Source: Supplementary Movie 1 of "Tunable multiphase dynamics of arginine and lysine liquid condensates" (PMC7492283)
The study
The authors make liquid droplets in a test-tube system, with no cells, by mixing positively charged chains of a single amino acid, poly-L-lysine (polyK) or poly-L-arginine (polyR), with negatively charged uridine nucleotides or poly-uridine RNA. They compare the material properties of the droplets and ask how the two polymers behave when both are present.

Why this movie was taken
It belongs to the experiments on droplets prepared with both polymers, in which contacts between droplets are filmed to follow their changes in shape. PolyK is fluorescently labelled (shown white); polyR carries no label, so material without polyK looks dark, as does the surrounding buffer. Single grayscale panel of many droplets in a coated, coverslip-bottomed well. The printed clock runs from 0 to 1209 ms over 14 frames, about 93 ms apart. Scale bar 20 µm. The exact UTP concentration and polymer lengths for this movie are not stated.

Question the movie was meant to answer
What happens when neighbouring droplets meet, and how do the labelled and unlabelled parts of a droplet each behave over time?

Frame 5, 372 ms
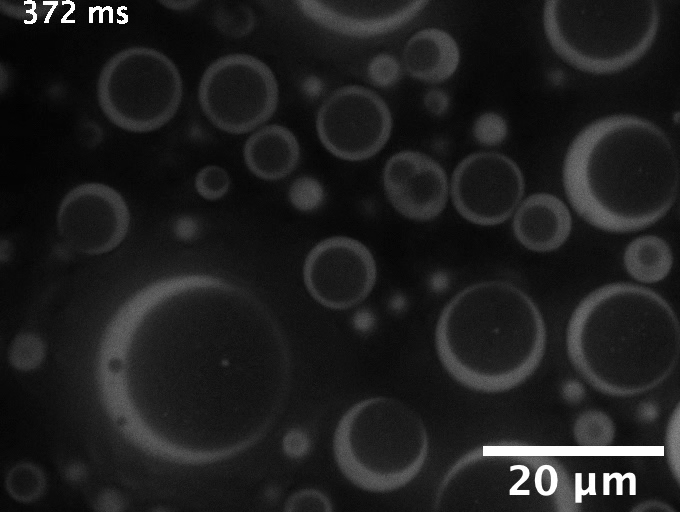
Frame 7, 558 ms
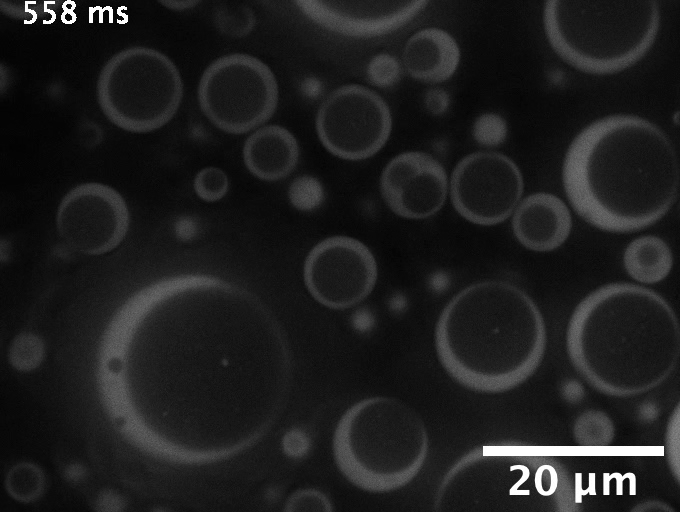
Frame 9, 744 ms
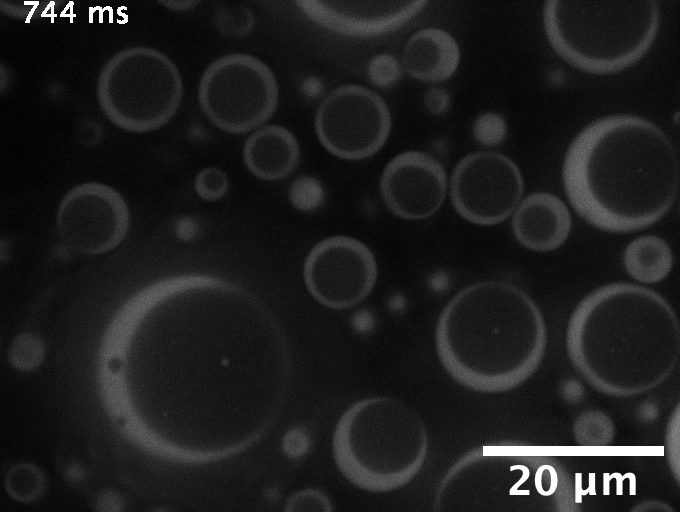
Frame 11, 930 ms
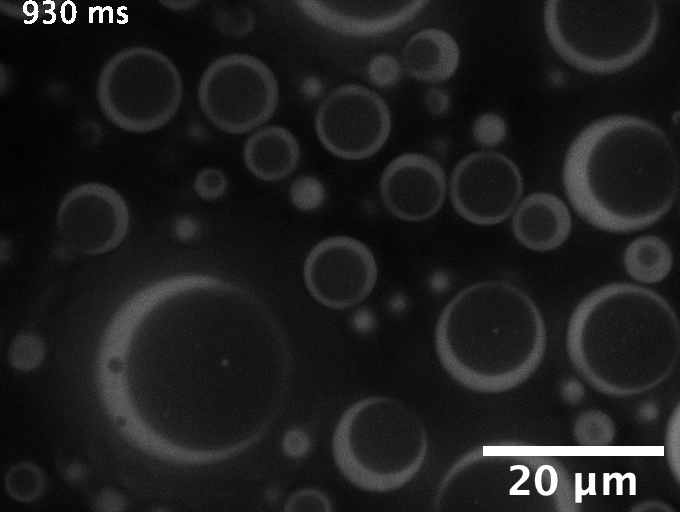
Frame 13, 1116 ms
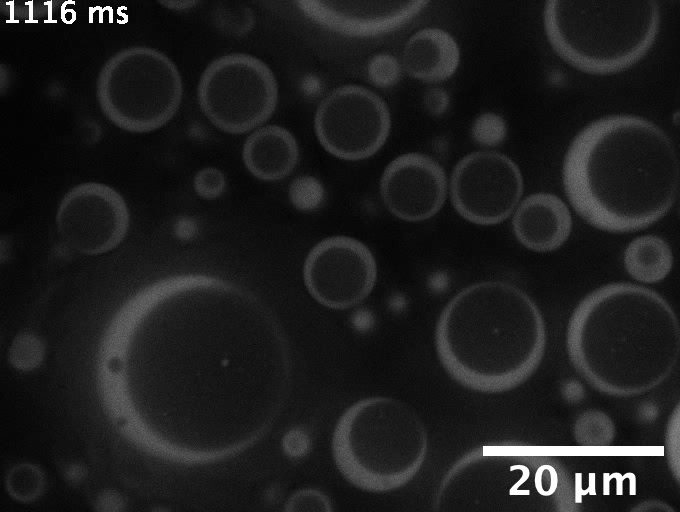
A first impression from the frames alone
Coalescence runs in two steps: polyK shells fuse and round first, then the cores wait, join and round more slowly without mixing. Seen: by 372 ms one oval shell encloses two weakly labelled cores. The shell is nearly round at 465 ms and circular at 558 ms, while a faint labelled line still divides the cores. The cores are one elongated body at 651 ms and round by about 1116 ms. Known: surface tension speeds rounding and viscosity slows it, and arginine condensates are generally more viscous than lysine ones. Inference: the two phases have separate mechanical clocks inside one droplet. Earlier measurements suggest the core's excess elongation (about 0.26, 0.15 and 0.09 at 651, 744 and 930 ms) falls more slowly late on. That could mean drag from the nearby shell wall, viscoelasticity, or only measurement error. Lower core-shell tension could also explain the slow core.

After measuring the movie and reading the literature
Droplet shells fuse fast, inner cores follow slowly
In the one fusion filmed here, the runny lysine shells of two layered droplets merge and become nearly round within about 0.2 seconds while the thicker arginine cores join and round later, which the source paper already shows and plots for this same event.

Limits first: this is one fusion (1 of 1 in the movie). A general claim would need many events at finer time steps, labelled polyR and a core-shell tension; none can be had from these files. The other two movies opened are too slow, at about 1 s per frame, to time it.

What is seen: two layered droplets, apart in frames 1-3, share one oval polyK shell by frame 5 (372 ms) with two polyR cores inside. The shell's aspect ratio falls 1.21, 1.05, 1.04, 1.01 over frames 5-8. Static droplets read at most 1.018, so the shell is nearly round at 465 ms and fully so by 651 ms. Two cores remain distinguishable in frames 5-7; one body is present from frame 8 and rounds from 1.25 to about 1.02 by frame 13, where it meets the static range.

Three parts of the reader's account are weaker. The dividing line is only 2-3.5 grey levels above the upper core. Across the waist the darkest value equals the upper core, and the waist widens in every frame from 5 to 8 (1.7, 2.0, 2.2, 3.5 um). That favours an open neck or overlap in depth over an intact film, and against a true wait. The slow tail is not needed: one exponential of 225 +/- 16 ms fits. My early rates do dip as the reader's do, and small noise alone would rarely give the reader's contrast, but later rates rise.

The likely cause is the ordinary one: polyR-UTP is far more viscous than polyK-UTP. The paper's slopes predict about 45 ms for the shell and 400 ms for the core; I find about 59 ms, from two informative points, and 225 ms, a core 1.8-fold faster than predicted. In Movie 5, 2 envelopes hold separate cores, one for over 150 s, but these envelopes stay oval, so they do not repeat the fast-rounding shell.

The source paper already reports this. Its text cites this movie for slower inner fusion, Fig. 4e shows this event, Fig. 4f plots both phases including the core plateau, and Fig. 4g gives the size scaling. Supplementary Fig. 5 and the full supplement text add no fusion timing. The other papers opened do not time core-shell fusion in the passages read.

A side point: by eye-matched panels, Fig. 4e-f spread over about 8 s frames that the movie clock puts in 744 ms. The clock agrees with Fig. 4g, so the figure axis is probably about tenfold too long (inference).

The finding is real for this event and already published.

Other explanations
1. Lower core-shell tension is the main reason the core is slow: about 15 %. Unmeasured; the paper's about 100 uN/m for polyR is for single-phase droplets in buffer. It may contribute.
2. For the frame 5-7 core stage, open neck with slow viscous growth: about 55 %. For: waist widens every frame and its darkest value equals the upper core. Against: waist could widen optically by overlap.
3. Same stage, polyK film draining between cores: about 15 %. For: weak band along the axis; Movie 5 cores stay apart for minutes. Against: the waist measurements in a check.
4. Same stage, cores overlapping or rotating in depth: about 30 %. For: frame 4 blur, upper core brighter (29 vs 21). It does not explain smooth rounding in frames 8-14. (2-4 can overlap.)
5. Viscoelastic or wall-drag slow tail: about 7 %. For: early log-rates 0.52, 0.29, 0.27. Against: later rates rise and one exponential suffices.
6. Splice or display artefact: under 2 %; frame differences 2.4-2.8 throughout, mean brightness down about 3 %.

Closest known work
PMC7492283 (opened; source and nearest): same event, same conclusion, AR curves and size scaling. Left as new: nothing about the finding itself; only the unreported detail of the core waist and the time-axis mismatch.
PMC8514506 (opened, keyword passages): single-phase condensates; polylysine:heparin fuses at about 30 ms, near its viscocapillary prediction, and shear relaxation governs others. Different: no core-shell fusion in the passages read.
PMC12232295 (opened, keyword passages): UTP/poly-lysine/R10 multiphase droplets; like phases can coalesce and an interfacial protein changes wetting. Different: no shell and core fusion times in the passages read.
PMC12146704 (not opened, abstract only): viscoelasticity and tensions of nucleolar subphases.

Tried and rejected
Threshold masks leaked into the touching neighbour, replaced by masked edge fits. Early static controls failed from off-centre or too wide rings; redone with Hough centres: 10 droplets measured, of which 6 gave usable outer and inner edges. In 4, one or both edges were poor (inner medians 1.056, 1.079, 1.245, 1.381, likely off-centre cores or wrong circles) and they were not used for the noise floor. Hand-placed core profiles repeated with errors and a waist width. Two-exponential fit rejected. Fitting with an AR offset of 0.01-0.02 shortens tau to 182-219 ms, so tau depends on the floor.

